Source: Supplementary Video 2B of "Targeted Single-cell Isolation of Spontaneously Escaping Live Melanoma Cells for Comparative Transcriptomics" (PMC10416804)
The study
The authors grow spheroids of the human metastatic melanoma line WM983c, embed each in a 3D collagen type I matrix, and image it by confocal microscopy over days to follow growth and invasion. They also sequence single cells picked by position and shape, and test candidate genes with drugs.

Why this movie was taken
It is the drug-treated example, paired with a vehicle (DMSO) spheroid in Video 2A. The drug is sulfasalazine (1 mM in the bathing medium), used as an inhibitor of the folate transporter SLC19A1. The cells express the fluorescent protein Dendra2, which fills them; the single cyan channel is presumably its unconverted green form. One panel, one spheroid, probably shown as maximum intensity projections of the imaged half of the spheroid (10x objective). One frame per day, days 0 to 10 (number at top left). By the methods, implantation was the day before day 0, and the day 0 image was taken before drug was added; the caption calls the number days post-implantation. Scale bar 200 µm.

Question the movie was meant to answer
Under sulfasalazine, how does the size of the spheroid change over time, and do cells leave it, when, and with what shape?

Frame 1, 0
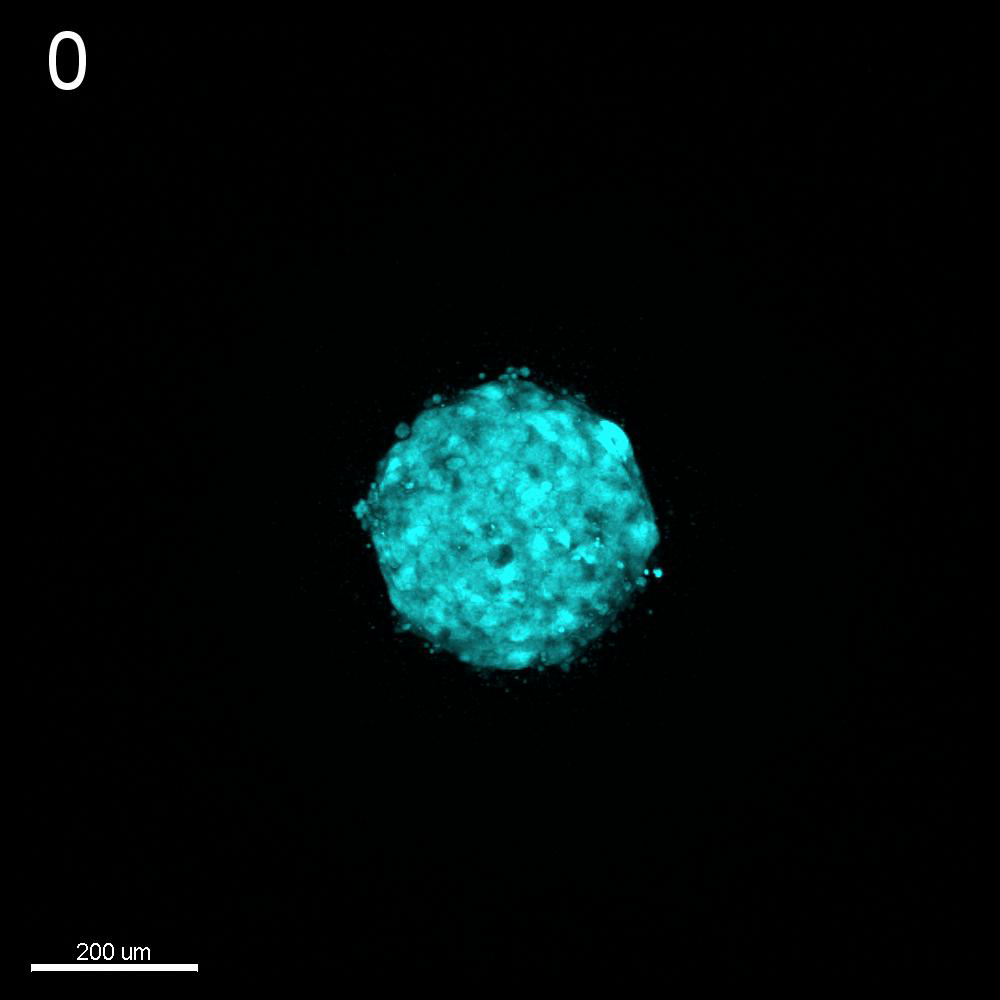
The system is a ball of human metastatic melanoma cells (WM983c) held together by cell–cell adhesion and enclosed in collagen I, a stand-in for the dermal matrix. In such spheroids, cells near the surface usually have the best access to oxygen and nutrients and do most of the proliferating. Rim cells can also grip collagen through integrins, pull on it and crawl out, singly or in strands. Growth needs folate, whose one-carbon units feed nucleotide synthesis, and SLC19A1 carries reduced folates into cells. Sulfasalazine is used here to block that transporter, although at 1 mM it could also act elsewhere, for example on the cystine transporter xCT.

This is the pre-drug baseline, about a day after implantation. The spheroid is compact and roughly 350 µm across, with flattened cells along parts of a smooth margin. Dendra2 fills cells throughout the projection, its patchiness probably reflecting uneven expression and cell packing; the small dark gaps could be weakly expressing cells or spaces. No cell extends a protrusion into the collagen, so invasion has not visibly begun. The small round bodies clinging to the rim are probably shed or dying cells and fragments left from spheroid formation and handling, since they lack the elongated shape of migrating cells.

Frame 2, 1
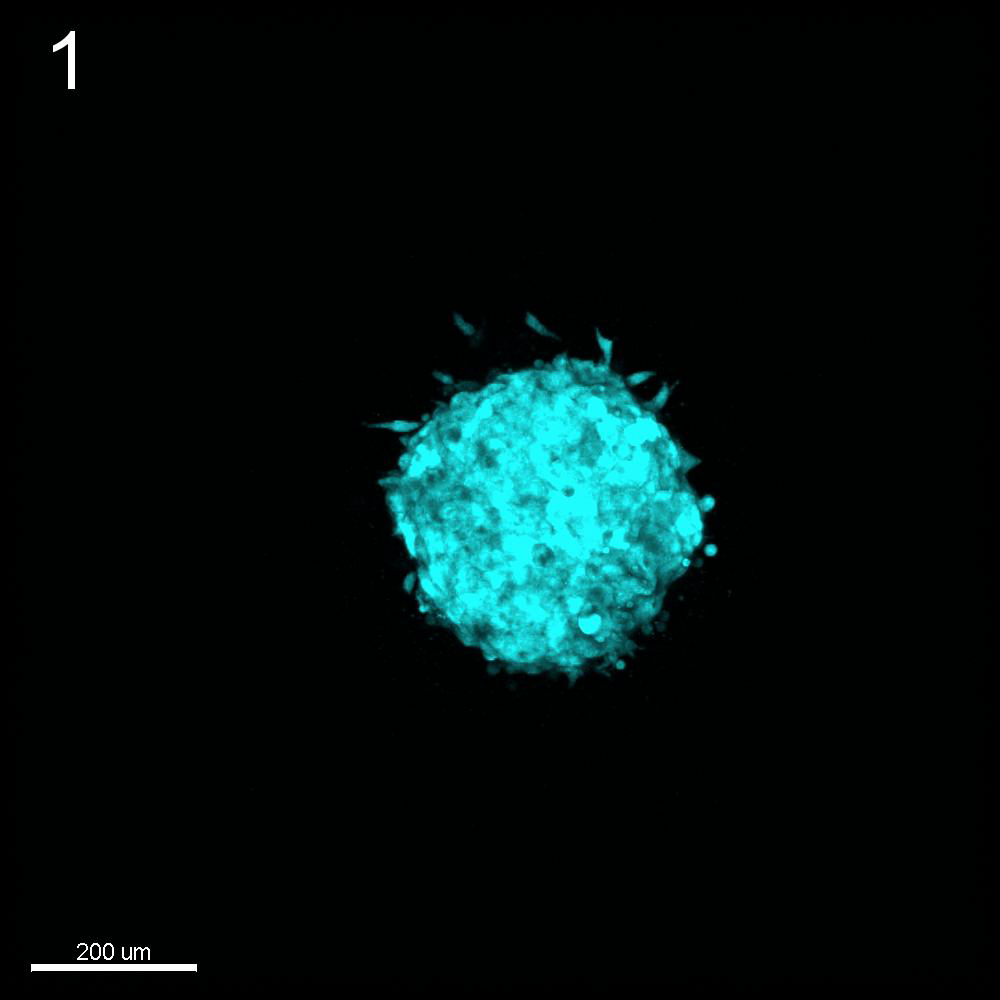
Cells at the rim have begun invading the collagen within the first day of sulfasalazine, so the drug has not blocked the start of escape. Several spindle-shaped cells, roughly 30–60 µm long, lie at the margin or just beyond it, mostly along one arc. Two are already separate, about 40–70 µm out, and most point roughly outward. This fits single-cell mesenchymal migration, in which actin probably drives a leading protrusion, integrins grip collagen and actomyosin pulls the rear free. One cell carries a long, thin outward process, and short spikes elsewhere on the rim may be earlier attempts. The one-sidedness could reflect uneven collagen.

The spheroid has also widened from about 350 to 375 µm, suggesting proliferation continues, perhaps on existing folate stores or with incomplete inhibition, though a loosening rim could contribute. The stronger Dendra2 signal is partly saturated and cannot be read as cell number. A few round cells at the rim could be dying or dividing.

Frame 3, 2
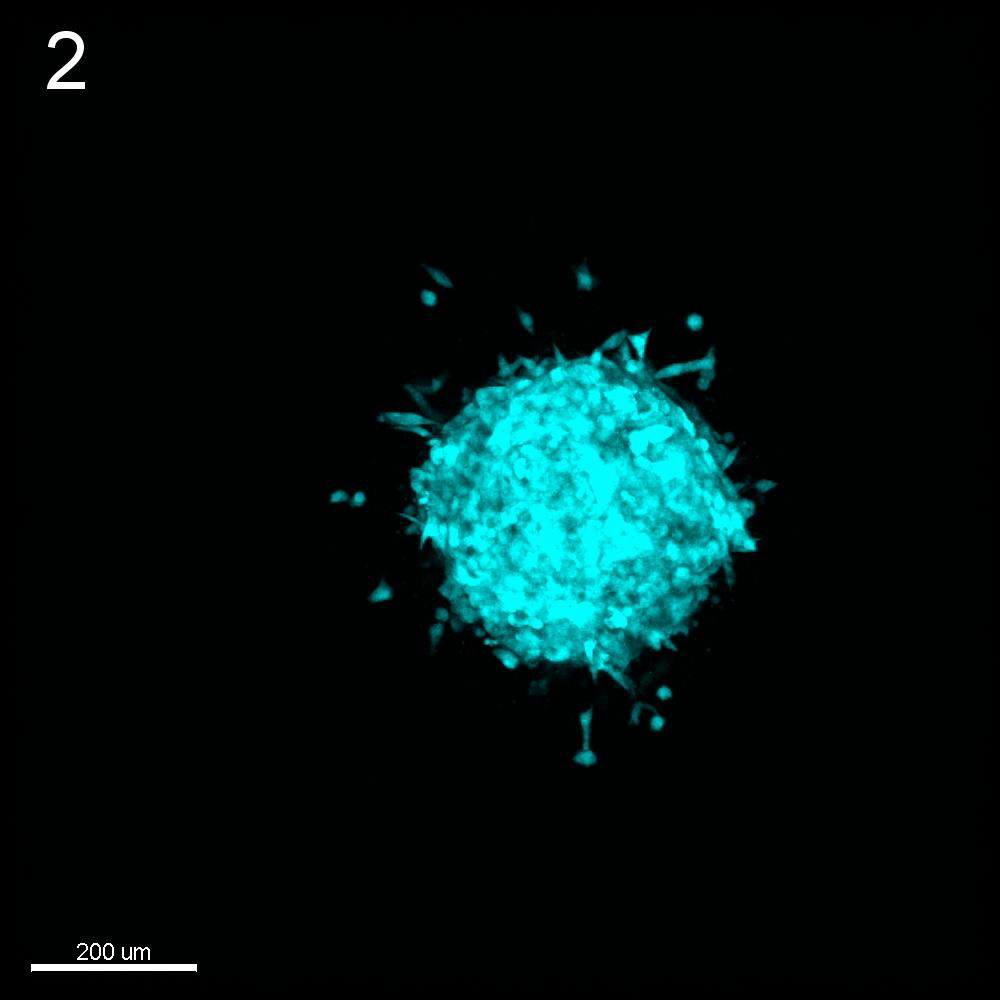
Sulfasalazine-treated cells are now escaping around most of the spheroid, so the one-sided exit noted on day 1 was more a matter of timing than a lasting barrier in the collagen. The leading cell has gone from about 70 to 130 µm beyond the rim; if it is the same cell, it covered roughly 85 µm, only 3–4 µm per hour net, plausible for slow mesenchymal crawling. Many escapees are spindles, and triangular or forked cells suggest competing protrusions. On the flank opposite the first escapees, a thin process joins two cell bodies, either one stretched cell or two linked cells.

Rounded cells about 20 µm wide now sit in the matrix too. They could be in mitosis, moving in an amoeboid way or dying; the close pair at one side might be recent daughters.

The spheroid itself widened only slightly, to roughly 390 µm, while its surface became more cobbled, probably as rim cells rounded and loosened. Losing cells to the matrix may offset some proliferation, so an antiproliferative effect cannot yet be judged.

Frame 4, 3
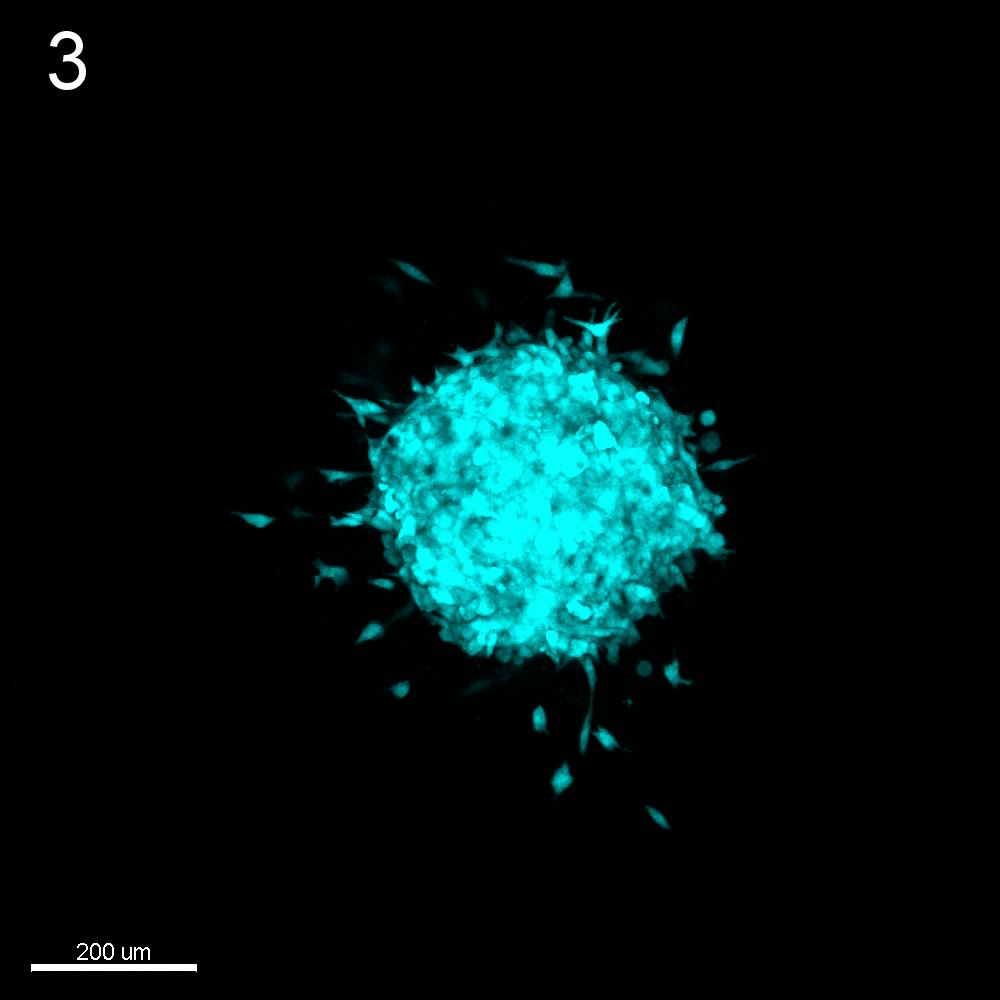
The melanoma cells keep moving into the collagen under sulfasalazine, while the spheroid itself barely enlarges, to about 400 µm across. The front has changed hands: yesterday's leader has stopped, staying nearly in place as the rim grew slightly toward it, and a different spindle now leads on the opposite flank, about 205 µm out. No cell lay so far out there on day 2, so it either crawled at least 5 µm per hour or came into view from another depth. Spindles with tapered ends lie on most sides, and new protrusions along the rim suggest that cells are still leaving.

Most escapees are now elongated and only a few are round, two of them close to the rim. This weakens the idea that the rounded cells of day 2 were mainly dying: many probably divided or re-spread, though daily frames cannot link individual cells securely, and dead ones could have lost Dendra2. One cell near the rim sends out several finger-like processes, probably probing collagen fibres before one protrusion wins. Another stretches roughly 100 µm outward from the rim, its rear apparently still held there. A few cells lie along the rim rather than pointing away, so guidance is not strictly radial.

With cells still being exported, the small size gain cannot separate slowed proliferation from loss to the matrix.

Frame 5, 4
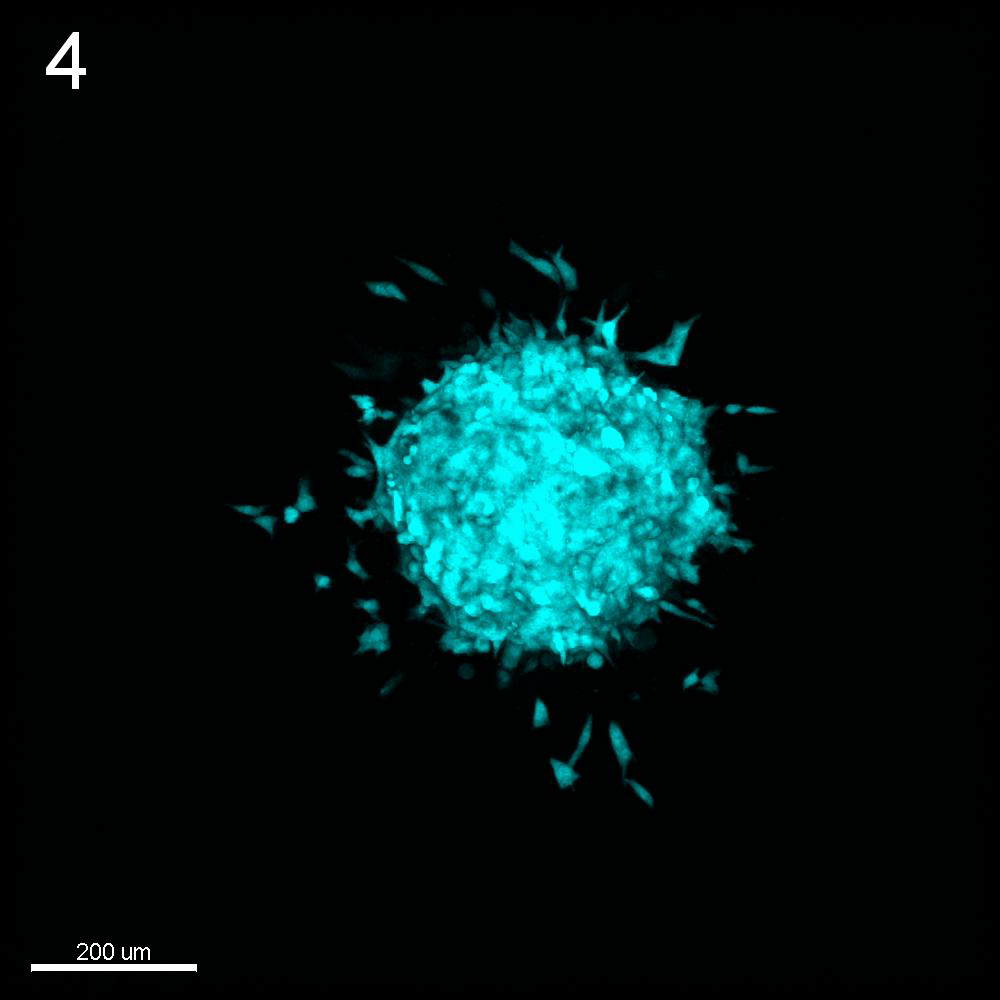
Melanoma cells keep leaving the spheroid under sulfasalazine, but the outermost reach has fallen back, while the core stays at about 400 µm. The farthest cell now lies about 170 µm beyond the rim, compared with about 205 µm yesterday. A spindle of similar size and slant lies some 35 µm closer in than the leader did, so that cell probably drifted back, as mesenchymal cells can when guidance is weak, although the leader could also have left the imaged volume.

Cells in the matrix may also be dividing. Two small neighbours sit near where one forked cell lay on one flank. On another flank, a lone spindle's place is now held by two cells with two more close behind; but dim cells already lay behind it yesterday, so movement into the imaged depth or convergence explains at least part of that group. The two round cells outside the rim are gone and spindles lie nearby, weakly supporting re-spreading over death.

A many-fingered cell near the rim now has fewer, thicker prongs, and its neighbour has two long arms, suggesting unresolved polarity. Small bright beads along one edge may be apoptotic fragments, but the spheroid shows no widespread breakdown.

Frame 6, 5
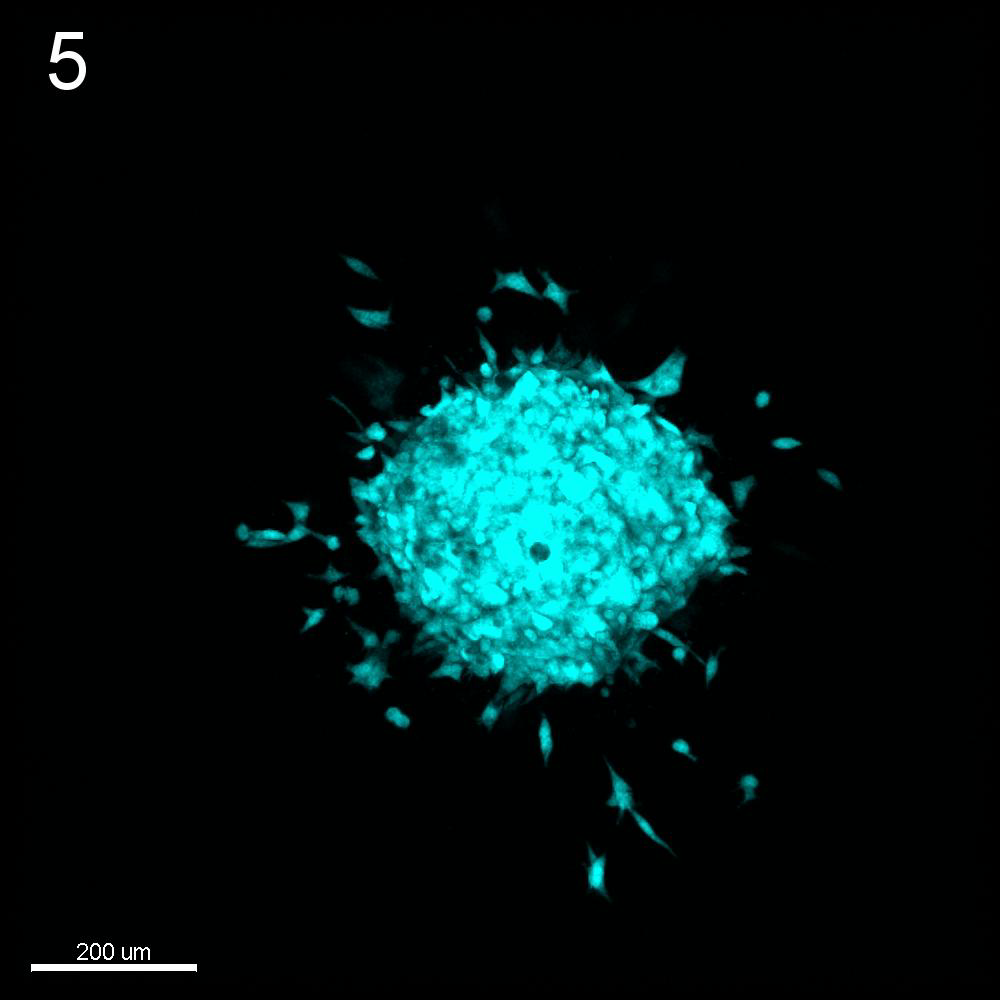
The melanoma cells resume their advance under sulfasalazine, so the stall noted on day 4 was a pause rather than a halt. The farthest cell now lies about 225 µm beyond the rim, compared with about 170 µm, and three cells spread out on the flank where two lay close together. Elongated escapees still dominate, consistent with mesenchymal crawling.

Matrix cells are probably dividing as well: two close, rounded doublets sit roughly where single spindles lay, as expected if mother cells rounded up and split. Other round cells, some with short tails, could be entering mitosis, retracting or dying.

The spheroid has widened along one axis, from about 400 to 440 µm, but hardly along the other. Proliferation, rim loosening or slight rotation could explain this, so it is weak evidence of growth. Its surface cells look more rounded and distinct, suggesting looser packing. A new cell-sized dark spot could be a void, a non-expressing cell or shading by an overlying object; it alone does not indicate a necrotic core.

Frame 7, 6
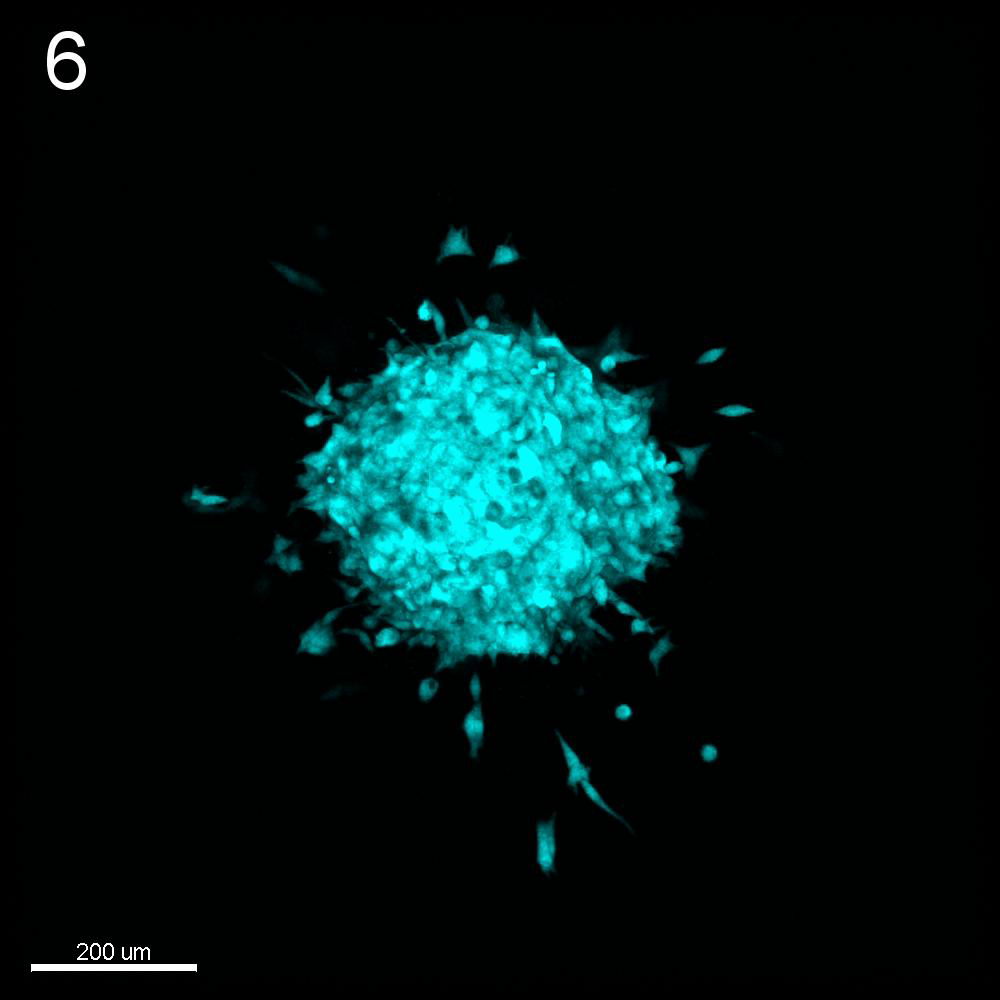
The melanoma cells have largely stopped gaining ground under sulfasalazine, and the spheroid shows no measurable growth. Allowing for a shift of the whole sample, the farthest cell is still about 225 µm beyond the rim, and several spindle and triangular cells hold nearly the same places. Cell losses and gains may be balancing at the core, which would fit weak net proliferation, but the vehicle-treated spheroid of Video 2A is just as flat over this step, so the pause cannot be assigned to the drug.

Individual cells still change shape: a round escapee is now a spindle near its old position, supporting re-spreading, while two tailed cells have become smooth and round, having retracted, entered mitosis or begun to die. Fewer escapees are visible on one flank and others are fainter, through death, loss of Dendra2 or movement out of the imaged depth.

The dark spot seen on day 5 apparently persists, now with several similar ones nearby. This makes chance shading less likely and suggests vacuoles, spaces or cells lacking Dendra2, possibly dying, though not a proven necrotic core.

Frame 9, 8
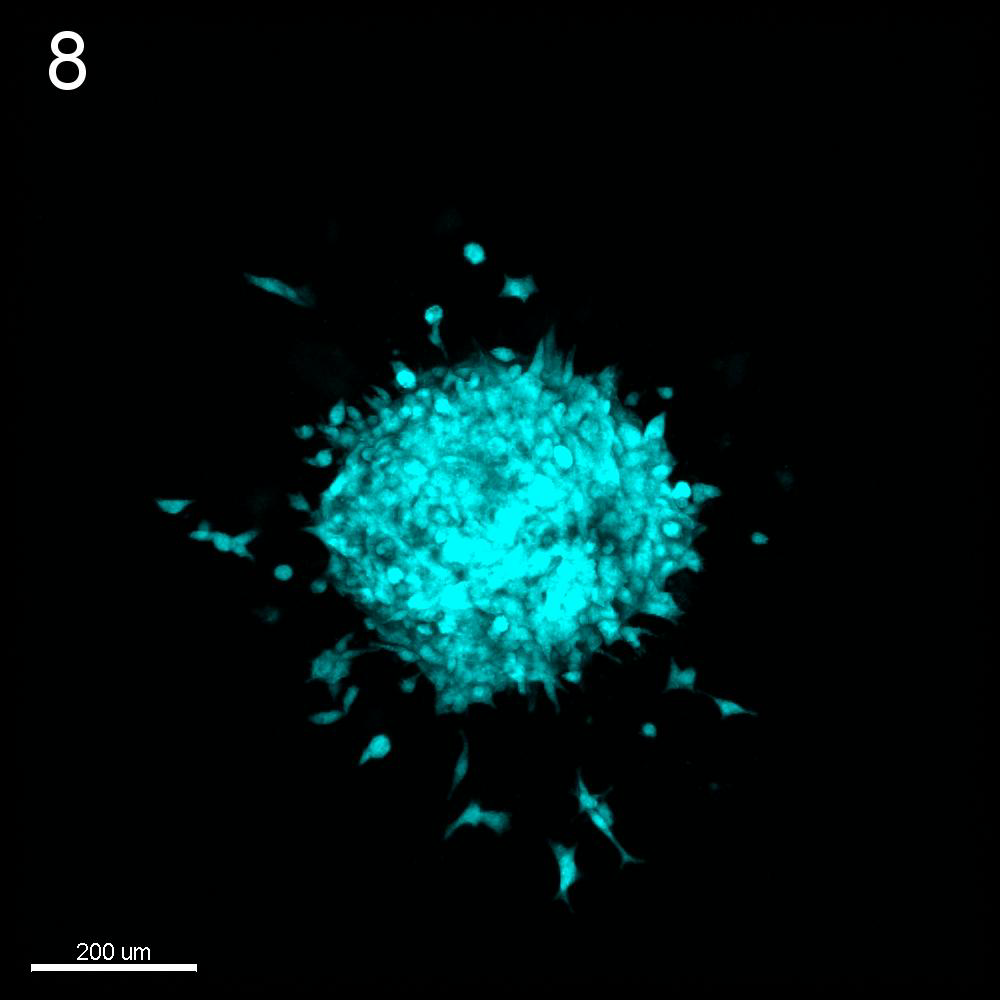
The melanoma cells resume advancing on some flanks under sulfasalazine, while the leading cell stays put. The day 7 image is identical to day 6, so this step may cover one day or two, and speeds are uncertain. Once the sample's shift is allowed for, that cell and its spindle neighbour have hardly moved, though the leader now extends several tapered arms, as if gripping or probing collagen without settled polarity. Elsewhere, a lone spindle is probably about 30 µm farther out, only about 1 µm per hour net. On one side the front goes from roughly 120 to 170 µm beyond the rim, and teardrop cells and outward spikes show continuing exit.

Escapees are also being lost. The two smooth, round cells of day 6 did not re-spread: one apparently remains round and smaller, the other is a faint speck, so death now seems likelier than mitosis. On another flank, bright spindles have gone, leaving faint traces through death or movement out of depth.

The spheroid is slightly larger (roughly 430–460 µm, about 5% more area), so growth remains weak. The small, sharp dark spots no longer stand out, so they were not a lasting void. Instead two broader dim patches have appeared or deepened, one near the middle and one toward the side, which could mean weakly expressing, loosely packed or dying cells, or shading by cells above them.

